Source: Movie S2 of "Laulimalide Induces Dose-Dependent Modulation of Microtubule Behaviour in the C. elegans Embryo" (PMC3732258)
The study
The authors add microtubule-binding drugs (laulimalide, paclitaxel, nocodazole) to live one-cell C. elegans embryos and film the first mitotic division to see the acute effects. The eggshell is made permeable to drugs by perm-1 or ptr-2 RNAi; which one was used here is not stated.

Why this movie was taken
It is a reference movie for one drug, paclitaxel at 100 nM, to compare with solvent controls (5% DMSO) and the other drugs. The embryo expresses GFP-tubulin (green; microtubules and centrosomes) and mCherry-histone (red; chromatin). It was first filmed in buffer without drug; drug was then added at the pronuclear migration/centering stage. Spinning disc confocal, 60x; stacks of 5 planes 2 µm apart, shown as maximum projections. The methods give one stack every 15 s; the printed clock (read as min:s, zero = drug addition) runs from -00:58 to 10:29. Single panel, no scale bar. Figures in the paper place posterior to the right; this is not stated for the movie.

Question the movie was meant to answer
What happens to the tubulin signal, the chromatin and the cell after paclitaxel is added, how soon, and where?

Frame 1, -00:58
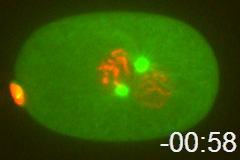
This one-cell C. elegans embryo has brought its two pronuclei together and is preparing its first mitosis. Normally the sperm supplies the centrioles. The two centrosomes they build nucleate dynamic microtubules, and dynein pulling on these asters unites the pronuclei, then centres and rotates the complex onto the long axis. After nuclear envelope breakdown, the same centrosomes organise the spindle, and cortical pulling shifts it toward the posterior.

The polar body, with its chromatin at one end of the egg, probably marks the anterior. The pronucleus nearer it is then likely maternal and the other paternal. Both hold condensed, thread-like chromosomes that remain in separate groups, as expected in prophase. The weaker histone signal in the presumed paternal set could reflect focal depth or less loaded mCherry-histone. GFP-tubulin is concentrated in two compact centrosomes at the junction between the pronuclei, with fine astral microtubules most visible around one of them; the rest is diffuse, mostly soluble tubulin. The complex lies slightly posterior of mid-cell and the centrosome axis is oblique, so centration and rotation look unfinished.

No drug is present yet, so this is the baseline. Paclitaxel binds tubulin within the microtubule and stabilises it, so adding it will test how far asters, spindle and chromosome movements depend on microtubule turnover.

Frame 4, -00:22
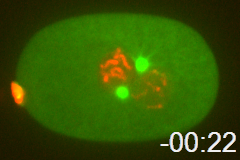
The embryo is still in prophase, its chromosomes already condensed and shifting within two intact pronuclei. In the presumed maternal set, the mCherry-histone threads overlap in a tight group; the paternal set resolves into a few thin segments and dots near the pronuclear rim. Chromosomes moving through the focal planes alter their apparent shape, so this short interval does not show whether they are compacting further. A faint histone haze still fills each rounded pronucleus at an unchanged level and GFP-tubulin is excluded from it, so the envelopes have not yet broken down.

The centrosomes remain bright and compact at the pronuclear junction, and their axis is still oblique: centration and rotation made almost no progress in these 36 s. Pulling forces may be nearly balanced, or rotation may simply be slow. The few astral fibres resolved around the more posterior centrosome differ from moment to moment, consistent with the rapid microtubule turnover expected before paclitaxel, although focus could contribute.

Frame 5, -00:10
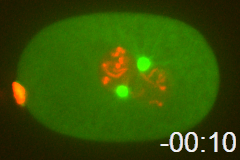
The embryo remains in prophase, in its last moments before paclitaxel. Its chromosomes still move within each pronucleus: one in the presumed maternal set now appears as a long arc, while the paternal set shows several fine loops and dots. Such rapid rearrangement probably reflects chromosomes jostling inside the nucleus and passing through the imaged planes. The bounded histone haze, with tubulin still excluded from the same area, shows that the envelopes are closed.

The centrosomes keep their size and oblique axis, so centration and rotation gain essentially nothing in these 12 s. The more posterior centrosome now shows several long, fine astral fibres running toward the nearby cortex, with fainter ones around its partner. Their changing pattern fits ongoing growth and shrinkage, though focus also affects which fibres are seen. Sparse, thin asters are therefore the pre-drug reference: sustained thickening or brightening later would suggest stabilisation, but must be separated from normal mitotic centrosome maturation.

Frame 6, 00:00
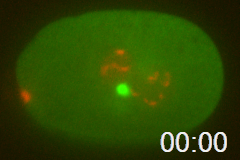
The embryo is still in prophase as paclitaxel is added, and nothing here can yet be read as a response to the drug. The more posterior centrosome has vanished from view within 10 s, while its partner stays compact, bright and in place. A centrosome is very unlikely to disassemble that fast and alone. More probably the solution exchange tilted or lifted the embryo, or changed the focus, because the polar body and chromosomes also look smaller and dimmer and the cell outline shifts slightly. The loss of visible astral fibres has the same likely cause, so it does not show depolymerisation.

This apparently different optical level is still informative: the presumed paternal chromosomes lie in short segments around a nearly empty centre. They probably sit close to the inner face of the nuclear envelope, and this arrangement, with no tubulin entering, supports a pronucleus that is still closed. The two chromosome sets also remain separate.

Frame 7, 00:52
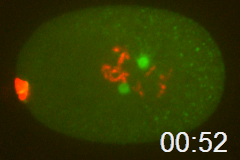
The embryo has passed two turning points by 52 s after paclitaxel: its pronuclear envelopes have become permeable, and tubulin has begun to assemble away from the centrosomes. At 00:00 a histone haze still filled each pronucleus; now the chromosomes are bright but the haze is gone, and GFP-tubulin is no longer excluded from the space around them. Loss of free nuclear mCherry-histone and entry of soluble tubulin are established signs of envelope breakdown in this zygote [PMC10355831]. Prometaphase has therefore begun, although the centrosome axis is still oblique and the chromosome sets are separate. Breakdown was probably due anyway, so its coincidence with the drug need not be an effect.

Small GFP-tubulin puncta dot the presumed posterior half, most densely toward the cortex, while the anterior has almost none; none were evident before the drug. Paclitaxel favours assembly, so these could be short, stabilised microtubules or small bundles. Why they favour the posterior is unclear: local drug entry, cortical polarity or uneven sampling of the cortex could contribute. Diffuse tubulin is more than a third lower than at 00:00, although the background outside the egg is unchanged and the embryo was not imaged meanwhile. Soluble tubulin has probably moved into assemblies, but focus or display could add to the drop.

The missing centrosome is back with short astral fibres, supporting the focus explanation. Its partner looks dimmer, perhaps for the same reason.

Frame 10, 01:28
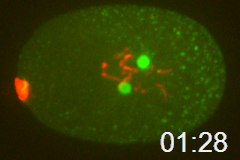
The embryo keeps assembling tubulin away from its centrosomes: over these 36 s the puncta become steadily more numerous and brighter, roughly doubling in the posterior and densest around its periphery and along one flank. This persistence, with chromosomes still resolved, strengthens the case for paclitaxel-driven assembly over a passing focus change. Sparse puncta now also appear in the anterior, so that cytoplasm can form them too, only later or less readily. The region around the chromosomes stays nearly free of them. Drug entering from the surface could explain the peripheral bias; centrosomes competing locally for tubulin or nucleating factors could also contribute. Diffuse tubulin stays at its new, lower level even as the centrosomes brighten again, which supports a real shift out of the soluble pool.

The more posterior centrosome brightens progressively, which could be drug stabilisation, normal maturation, or both. Its partner fades, then recovers within 12 s, most likely through focus. Only short, faint astral fibres are resolved, and the axis remains oblique, so rotation has not advanced. The chromosomes are smooth, well separated rods in two sets, with no histone haze around them and tubulin filling the space between. That is prometaphase with open envelopes, but no spindle fibres have captured them visibly.

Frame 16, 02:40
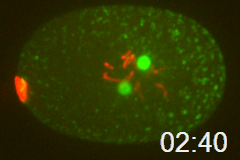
The embryo is now enlarging its non-centrosomal tubulin assemblies as well as adding new ones. Many posterior foci become coarser and brighter, some form short rods or clusters, and the anterior cytoplasm more than doubles its puncta, though it still lags. Two foci near the posterior flank persist almost in place for about 48 s, far longer than a growing microtubule end would stay at one spot in an untreated embryo. They are therefore probably anchored or poorly mobile clusters of paclitaxel-stabilised microtubules, although single filaments are not resolved.

The centrosomes barely move and their axis stays about 54 degrees from the egg's long axis. In the companion solvent embryo the axis had swung nearly onto the long axis by 02:12 after addition. This embryo showed no rotation in the minute before drug, but that is too short to say it would never have rotated; stabilised or weakened asters may be failing to turn it. The more posterior centrosome keeps a halo of short astral fibres, with no thick bundles; its partner remains dimmer, perhaps because of focus.

The chromosomes stay as separate rods in two spread-out sets, one on each side of the centrosome axis. Although the envelopes have opened, no microtubules between them are organised as a spindle, so prometaphase is not advancing visibly.

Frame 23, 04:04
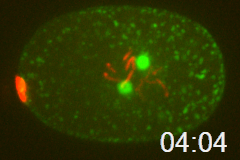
The embryo now draws some of its non-centrosomal tubulin into larger assemblies in the posterior, while the overall number of foci still holds or rises. Over about 50 s, neighbouring foci near the posterior pole draw into one bright, irregular cluster, and others line up as a short chain along the nearby flank. Stabilised microtubules could be growing into one another or being bundled by motors and crosslinkers; shifts in focus could exaggerate the merging. Foci also line much of the cortex, and the anterior ones coarsen and multiply, so the response is embryo-wide but still posterior-biased.

The centrosomes hold their places and oblique axis. The dimmer one brightens modestly, while long astral fibres remain hard to resolve, so paclitaxel at this dose has not visibly built large asters.

The chromosomes stay in two sets with no spindle between them, consistent with a stalled prometaphase. Several look long and thread-like, especially the paternal ones, which now touch end to end; orientation and focus affect how long each appears. Each set is still about as spread as it was soon after envelope breakdown, so nothing is yet gathering them onto a plate.

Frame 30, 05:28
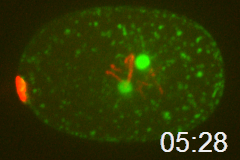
The embryo continues to consolidate its non-centrosomal tubulin. The irregular cluster near the posterior pole rounds up into one compact focus by 04:52 and then stays nearly in place. Its persistence supports real coalescence over a focus artefact. Crosslinkers or motors probably draw stabilised microtubules together, though I cannot see how they are arranged inside. Across the cytoplasm the brightest foci gain signal, including in the anterior, without a clear fall in their number, while short rods become clearer along the posterior cortex. These rods are probably small microtubule bundles lying along the membrane.

The centrosomes stay put, still oblique. By 05:28 each shows one or a few faint astral fibres, so some asters persist without obvious thickening. The anterior-side centrosome dims after 05:04 while its partner does not; a change of focus could do this, so loss of tubulin is not established.

Both chromosome sets begin to draw together: the maternal rods swing in toward the centrosome axis and the paternal ones look shorter and closer. With the envelopes already open, this could be weak pulling by residual microtubules, or remnant membranes closing in around each set. The two sets remain separate and no spindle has formed.

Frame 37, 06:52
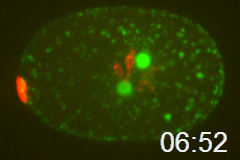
The embryo continues bundling its stabilised tubulin into compact assemblies, now at further sites. A lobed cluster along the posterior flank tightens into one bright focus by about 06:28 and then stays in place, another compacts on the opposite flank by the same time, and the focus nearer the posterior pole persists. Neighbouring microtubule bundles are probably being crosslinked or drawn together. Short rods persist beneath the posterior cortex with little displacement, which suggests tethering there.

The anterior-side centrosome stays at the dimmer level it reached by 05:28 and looks slightly broader by 06:52, while its partner stays bright. Unequal focus could explain the difference, so neither growth nor lasting tubulin loss is established. The astral fibre clearest at 05:28 fades. The oblique axis is unchanged and the spacing of the centrosomes grows by only about 6%.

The main change is in the chromosomes: within 72 s each set gathers from a broad scatter of rods toward a narrower mass beside the centrosome axis. Residual microtubule pulling, collapse of remnant envelope membranes and late condensation are all possible. The two sets still do not mix, and no spindle is resolved. In the companion solvent embryo, anaphase had begun by 05:26 and a furrow by about 06:40, so mitosis here already runs late.

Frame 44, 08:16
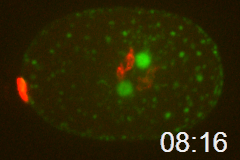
The embryo keeps condensing its stabilised tubulin into separate foci. Near the posterior, an elongated cluster tightens into another compact focus while those formed earlier stay nearly in place. Under the posterior cortex, small foci give way to clearer short rods by about 07:40, lying parallel along the membrane. Local bundling and growth probably produce them, with cortical tethering limiting their drift. The late fading of tubulin everywhere accompanies a shift in image level, so it does not show disassembly.

The maternal chromosomes draw into one connected, folded mass beside the centrosomes, and the paternal set tightens into a faint ring-like tangle. Each mass is now about half as wide as the scatter of rods at 02:40, and the two have moved closer to the centrosome axis, yet they do not join or form a plate. In this zygote mitosis is semi-open, and membranes normally persist between the parental sets until chromosomes congress just before anaphase [PMC8956289]. Remnant membranes around each set could therefore keep them apart and shape them here, but no membrane marker shows this. A short curved fibre beside the anterior-side centrosome is the only new one resolved nearby, and the centrosomes keep their oblique axis with nearly the same spacing.

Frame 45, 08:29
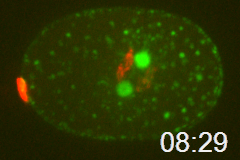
The embryo essentially holds its state over these 13 s: its stabilised tubulin foci persist, and no spindle takes shape. GFP-tubulin brightens everywhere, but so does the background outside the egg, so this is a change in image level, and the fading at 08:16 was not disassembly. The compact posterior foci and the rods beneath the posterior cortex stay nearly in place, while some smaller foci drift by about their own width. That fits larger bundles being less mobile or better anchored in the cytoplasm.

The two chromosome sets remain apart, one on each side of the line between the centrosomes. Both are elongated roughly along that line, whereas a metaphase plate would lie across it. The paternal ring-like outline becomes less distinct, through further collapse or refocusing. The centrosomes do not separate, and no microtubule bundles resolve between them and the chromosomes. Since the envelopes opened more than seven minutes ago, the barrier to microtubules is gone, and it is effective bipolar capture that appears to be missing.

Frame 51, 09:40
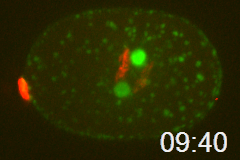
The embryo's chromosomes change outline where they lie rather than congressing. The maternal set gradually loses its folded shape and becomes a nearly continuous, straighter band, while the paternal set narrows into a fainter strand; the maternal band is hardly narrower than at 08:29, so most of the gathering is already over. The two lie roughly parallel, flanking the line between the centrosomes. The gap there holds only a diffuse tubulin haze, much of it probably the centrosomes' own halo, with no resolved bundles. A functional spindle should by now fill that gap and hold the chromosomes across its axis. Remnant envelope membranes, late condensation or weak stretching toward both centrosomes could shape the bands, but I resolve no fibres that would pull them.

The centrosomes move apart by about 8% by 09:28, then ease back slightly, and their axis begins to turn away from the egg's long axis. A few faint fibres may radiate from the more posterior one.

Near the posterior pole, small foci beside the compact focus appear to join it by about 09:16, suggesting bundling continues. The flank focus instead dims and looks lobed by 09:40, probably partly from refocusing. The short cortical rods stay in place, supporting tethering.

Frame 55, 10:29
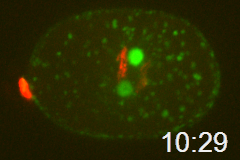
The embryo ends the movie without a resolvable spindle, anaphase or furrow, more than nine and a half minutes after its envelopes opened. The companion solvent embryo went from closed envelopes to anaphase within about 5.6 min and then furrowed, and *perm-1* RNAi itself leaves division timing normal [PMC3173474]. Mitosis is therefore delayed or blocked here, most simply by paclitaxel, although one embryo cannot exclude damage from imaging.

The centrosome pair and chromosomes pivot together by 10:04, then hold. Their axis turns further from the egg's long axis, to about 71 degrees, opposite to normal rotation. Posterior foci and cortical rods do not turn with it, so the pivot is internal, perhaps because residual microtubule forces are unbalanced. The centrosomes also draw slightly closer, so their earlier slight separation was not spindle elongation. The maternal band straightens and the fainter paternal strand bends, but the sets remain apart, neither forming a plate nor segregating. The anterior end of the cell narrows slightly, symmetrically and without a cleft, so this is not a furrow; its cause is unclear.

The dimmed flank focus becomes compact and bright again by 10:04, supporting refocusing rather than disassembly. Large foci and cortical rods persist, consistent with stabilised microtubule bundles. Paclitaxel's clearest effect here is therefore early, lasting tubulin assembly away from the centrosomes, strongest in the presumed posterior.

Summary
In a one-cell *C. elegans* embryo, two centrosomes normally nucleate dynamic microtubules that centre and rotate the joined pronuclei, then build the spindle. Before drug (-00:58), this embryo has two compact centrosomes, fine asters, mostly diffuse tubulin and condensed chromosomes in two closed pronuclei. Centration and rotation are unfinished. Between 00:00 and 00:52 the pronuclear envelopes become permeable: the free histone haze disappears and tubulin is no longer excluded. In the same gap tubulin puncta appear away from the centrosomes, mainly in the presumed posterior, and diffuse tubulin falls by more than a third. Puncta spread to the anterior, coarsen by 02:40, and from about 04:00 some gather into compact foci and short cortical rods, probably bundles of stabilised microtubules. The centrosomes show few resolvable astral fibres, their axis never aligns with the long axis, and their spacing varies by less than a fifth. Between about 04:30 and 07:30 the scattered chromosome rods gather into two masses, which later become straighter bands. At 10:29 there is still no resolvable spindle, anaphase or furrow.

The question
The movie answers this well for tubulin and partly for the rest. Non-centrosomal assemblies are absent at -00:58 and 00:00, present by 00:52, widespread but denser in the posterior and periphery at 04:04, and rounder and somewhat fewer by 08:16 and 10:29. Diffuse tubulin is lower from 00:52 on; the first drop happened while the embryo was not being imaged, so bleaching cannot explain it, but the slow later decline may be partly bleaching. Envelope breakdown goes ahead, so the failure comes after it: chromosomes stay in two separate sets beside the centrosome axis (08:16, 10:29) for more than nine and a half minutes. The companion 5% DMSO embryo rotated its centrosomes by 02:12, began anaphase by 05:26 and furrowed by about 06:40. This makes paclitaxel the likely cause of the failed rotation and division, but each condition is one embryo and they were not at an identical stage. In the companion 1 µM paclitaxel movie, large asters and long cortical bundles form instead, so 100 nM gives a weaker, more scattered assembly. Focus and brightness changes, as at 00:00 and 08:16, and the 52 s gap prevent exact tubulin amounts or onset.

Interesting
1. Assemblies favour the posterior while the anterior lags (00:52 to 04:04). The bias is clear, its cause uncertain: polarity could make the posterior more permissive, or drug could enter there first. Test several embryos with full-depth stacks, fluorescent taxane and *par* mutants.

2. Scattered foci become compact and persist (04:04 to 08:16). Clustering is fairly well supported; motor- or crosslinker-driven bundling is a guess. Dynein or kinesin depletion with fast 3D tracking would test it. Electron microscopy would show whether the foci contain microtubules. Tubulin-coated drug crystals can imitate bundles, though in vitro they formed only near 1 µM and above [PMC2194920]. EBP-2 imaging could ask whether the foci still grow.

3. The chromosome sets gather into bands on either side of the centrosome axis after the envelopes have opened (08:16, 10:29). The arrangement is clear; the cause is not. Mitosis here is semi-open, and membranes between the parental sets normally split only as chromosomes congress, helped by cortical pulling [PMC8956289]. Without a working spindle they may persist and keep the sets apart, or microtubules may simply fail to capture kinetochores. A LEM-2 or lamin marker and a kinetochore marker would separate these.

